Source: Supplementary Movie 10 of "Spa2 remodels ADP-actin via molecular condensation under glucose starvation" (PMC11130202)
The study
The authors deprive living budding yeast (Saccharomyces cerevisiae) of energy, by removing glucose or adding the glucose analogue 2-deoxyglucose (2-DG), film actin cables, and test what Spa2, a scaffold protein of the bud tip, and its parts do.

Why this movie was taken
It compares cells carrying only part of Spa2, during 2-DG treatment. Actin cables are labelled with Abp140-3×GFP (shown in grey). There are three panels, one strain each. The printed labels read, left to right, Spa2(1-281), Spa2(281-535) and Spa2(1-281); the numbers are the amino acids kept. The supplement lists the strains as spa2(1-535), spa2(281-535) and spa2(1-281), so the left label is probably a mistake for Spa2(1-535), but this is not certain. Spinning disc confocal imaging. Six frames; the printed clock runs from 00:00 to 05:00 (0 to 5 min). Scale bar 2 µm.

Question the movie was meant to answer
Does the actin cable signal change during 2-DG treatment, and does this differ between the Spa2 truncation strains?

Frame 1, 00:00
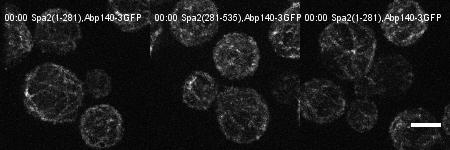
Budding yeast build actin cables, bundles of filaments that the formins Bni1 (bud tip) and Bnr1 (bud neck) nucleate and elongate and that tropomyosin stabilises. Type V myosins carry secretory vesicles along them toward the growth site. Spa2 scaffolds the polarisome, the bud-tip complex that helps concentrate Bni1 and its partners. Abp140-3×GFP binds filamentous actin, so its signal reports mainly cables, though cortical patches can contribute. Cables normally extend at about 0.3-0.7 µm/s and turn over as fast [PMC7900418], so one crossing a 4 µm cell is renewed within tens of seconds. Hexokinase phosphorylates 2-DG into a dead-end product that blocks glycolysis, and ATP plummets [PMC7886833]. The test is whether cables persist as energy falls, and which part of Spa2 matters.

At the clock's start, all three strains still hold filamentous actin. In the left strain, a large cell has fine cables crossing it and running along its cortex, with a bright cortical focus on the side away from a small neighbour; if that neighbour is its bud, the focus is probably where cables meet rather than the growth site. In the right strain, one cell's cables radiate from a bright focus. Most other cells, in every strain, hold a mesh of speckles and short segments, so Spa2(281-535) is not yet distinct, although one of its small cells has a brighter cluster. Dim cells may lie outside the focal plane. This variation, and the unknown delay since 2-DG addition, make each cell its own best baseline.

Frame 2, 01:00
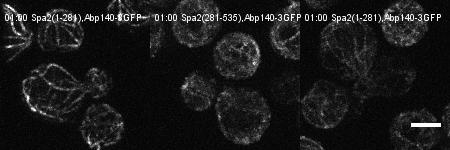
The left strain, probably Spa2(1-535), reorganises its actin into fewer, thicker, brighter cables within this minute. In the large cell the fine mesh gives way to long bundles that converge on the junction with its small neighbour, so the pair is probably a mother and bud joined at the neck. The cells above show stout cables too, and in one of them several meet at a new bright cortical focus. Because the whole field sharpens at once and the bud and neck come into view, a focus change could contribute. The authors' glucose-starvation movie, where this strain is labelled Spa2(1-535), shows the same one-minute step, which favours a real response.

Falling ATP may slow filament severing and turnover, letting bundles accumulate, but continued formin assembly or filament bundling, perhaps by the Spa2 fragment itself, would look similar.

Spa2(281-535) stays mostly punctate; one cell gains a brighter cortical arc, and only a cell at the field's edge has a stout cable crossing it. In the right strain, Spa2(1-281), one cell loses its central focus and shows faint cables fanning toward its neighbour, while a small round cell nearby drops out of view, so cells or focus have shifted there. Filaments persist without brightening.

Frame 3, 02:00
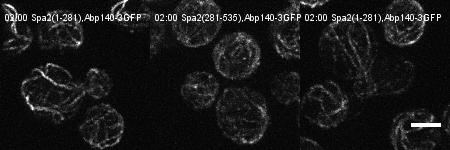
Actin cable consolidation now appears in all three strains, so it no longer sets the left strain apart except by its earlier start and brighter bundles. In Spa2(1-281), diffuse, speckled signal resolves into long filaments: the large cell's faint fan becomes a few distinct cables converging on the junction with a small neighbour, probably its bud, and several surrounding cells gain curved bundles along the cortex. These cells change together without gaining total signal, which suggests that existing filaments are being gathered into bundles as energy falls; a focus change across the whole field could also act on all of them.

Spa2(281-535) responds more weakly. The cell that had a bright cortical arc loses it and shows short, curved segments inside and around its edge, so that arc was not a lasting cable. The large cell below gains thin arcs, and the cell at the field's edge again has stout curved bundles, differently arranged from a minute ago.

In the left strain, the mother's thick bundles persist while finer strands thin out, and the round cell below it gains clearer cables. The bundle that followed the mother's cortex from the far-pole focus now starts to bow inward. Filaments are probably merging into bundles as severing slows, but continued assembly could add to them.

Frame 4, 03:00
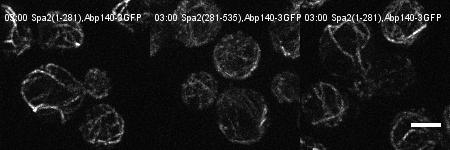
Cables in both strains flanking Spa2(281-535) persist but keep rearranging, so energy loss has not yet frozen the network. In Spa2(1-281), separate long cables in the large cell give way to a loop, anchored at a bright point on the cortex, that narrows into a single strand toward its small neighbour; the cables may have merged side by side, or new ones may have replaced them. Nearby cells also hold stout cables: one gains a thick, nearly straight bundle at its edge, and another's curved cables now meet at angles. In the left strain, the mother keeps its long cortical bundle and the bright focus at its far pole, and the bundle starting at that focus now arches clearly away from the cortex, as a cable under compression or pull might. Its cables near the neck fade, so brightening there has not continued. The cell above changes least, its cables still meeting at the same bright focus.

Spa2(281-535) stays weaker. The round cell loses its internal curved segments and keeps speckles plus a patchy cortical arc, while the large cell below gains a brighter cortical streak and fine filaments, and the edge cell a bright cortical bundle. Some bundling therefore occurs here too, probably with less lasting cable assembly. Cells shifting in focus could explain part of this change.

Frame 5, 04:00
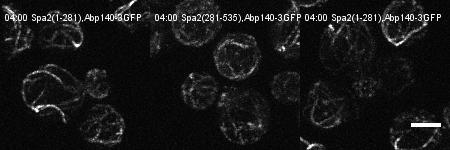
The left strain's cables now largely stop rearranging, while those of the other two strains keep being replaced, so the strains differ more clearly than before. The left strain's mother retains its long bundles in nearly the same places, including the arched cable beside its far-pole focus, and her bud, the round cell below and the cell above also keep their arrangement. A normal cable would be renewed many times in a minute, so holding its place fits slowed turnover or strong bundling better than continued assembly alone, although steady regrowth along the same paths is not excluded.

In Spa2(1-281), the large cell's loop and connecting strand give way to faint, speckled filaments, and only short, bright pieces remain near the loop's former cortical anchor. The small body below it, probably its bud, shows only puncta, possibly cortical actin patches. The adjacent cell keeps a bright cortical bundle, now sharply bent, and another nearby cell keeps curved cables in a new arrangement. The loop has therefore either disassembled or left the focal plane.

Spa2(281-535) is not unable to make long cables: the round cell gains a curved cable around its interior, and the edge cell shows thick parallel bundles, while the large cell below loses its cortical streak and becomes speckled. Its cables seem short-lived, though focus could mimic that.

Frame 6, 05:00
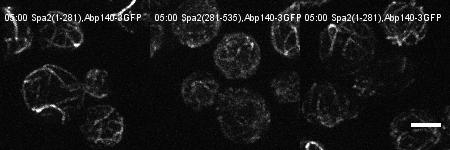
Actin cables last longest in the left strain, probably Spa2(1-535), and this final minute confirms that difference. Its mother keeps long cortical bundles and strands running to the neck in almost the same arrangement, the bud keeps a curved cable along its edge, and the cell above barely changes around its bright focus. The bright arc from the mother's far pole also persists. Faint signal along the mother's earlier outline lies outside it, so it is probably her own cable, arched inward off the cortex, rather than a neighbour's edge.

In Spa2(281-535), the round cell's curved cable breaks down into speckles and short segments, and the large cell below becomes more diffuse, supporting short-lived cables. The cell at the field's edge again has stout cables, now meeting at a cortical focus, so this strain can still assemble them but rearranges them each minute.

Spa2(1-281) is mixed: the large cell gains a bright, narrow loop at the cortical point where its earlier loop was anchored, while its neighbour's bent bundle gives way to shorter, angular ones.

Cables that hold their places point to slower turnover or stronger bundling in the left strain, though maintained assembly could add to it. Few cells, focus drift and bleaching keep the strain comparison tentative.

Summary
Formins at the bud tip and neck assemble yeast actin cables, which guide myosin-driven secretion. Their normally rapid turnover depends on ATP, which 2-DG depletes. At 00:00 all three strains hold filaments, mostly a fine mesh or speckles, although Spa2(1-281) has a cell with cables radiating from a focus.

By 01:00 the left strain, probably Spa2(1-535), shows fewer, thicker bundles; its large mother's cables converge on the neck. Some near the neck fade from 03:00, but from 03:00 to 05:00 the remaining bundles hold nearly the same places in every left-strain cell that can be followed. Spa2(1-281) resolves distinct cables by 02:00 and forms loops and stout cortical bundles by 03:00, yet these bend, vanish or are replaced each minute. Spa2(281-535) stays more speckled: one cell gains a curved cable at 04:00 that breaks up by 05:00, and only an edge cell has stout cables through much of the movie, rearranged each minute.

The network therefore consolidates in all three strains to some degree but nearly stops rearranging only in the left one. That stillness favours slowed turnover or stronger bundling over continued assembly alone; the movie does not separate the first two.

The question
The movie answers this partly. The cable signal changes during 2-DG treatment and appears to differ between strains. The left strain consolidates earliest (00:00 to 01:00) and keeps its cables longest (03:00 to 05:00). Spa2(1-281) responds later and unevenly (02:00 to 05:00), and Spa2(281-535) most weakly apart from its edge cell. The authors' glucose-starvation movie repeats the pattern, with its left strain printed as Spa2(1-535), which supports a label error here. If so, neither 1-281 nor 281-535 alone matches the two joined, so both parts probably work together. In their 2-DG movie of the tagged fragments, Spa2(1-535)-GFP lines cable-like filaments, while Spa2(281-535)-GFP is punctate, strongest in a small bud, and Spa2(1-281)-GFP is diffuse, so a fragment that coats and bundles filaments is a plausible cause. In earlier work, spa2-deletion cells also had more disrupted cables under energy depletion [PMC6838200]. This movie alone cannot establish the cause: it has few cells, possible focus drift, bleaching, and no untreated, full-length or spa2-deletion cells.

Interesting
Cables bend and loop. In Spa2(1-281), a nearly straight cortical bundle at 03:00 is sharply bent at 04:00 and replaced by shorter, angular ones at 05:00. In the left strain's mother, a bundle starts to bow inward at 02:00 and stays arched from 03:00. Long cables may buckle against the cortex or be pulled by myosin. I am moderately sure of the shape change, but not of the cause. Fast z-stacks with a conditional myosin V mutant would test it.

Bright cortical foci persist where cables meet. One appears at 01:00 in an upper left-strain cell and lasts to 05:00, and a Spa2(281-535) edge cell has one by 05:00. They may be formin clusters or simply overlapping cables; my confidence is low. Imaging tagged Bni1, Bnr1 and Spa2 with Abp140 would tell.

Cells of one strain respond differently: at 04:00 a Spa2(1-281) cell is faint while its neighbour holds a thick bundle. ATP level or cell-cycle stage could differ, or the focal plane could mislead; my confidence is low to moderate. Pairing an ATP sensor and a bud-stage marker with volumetric cable measurements would test this.

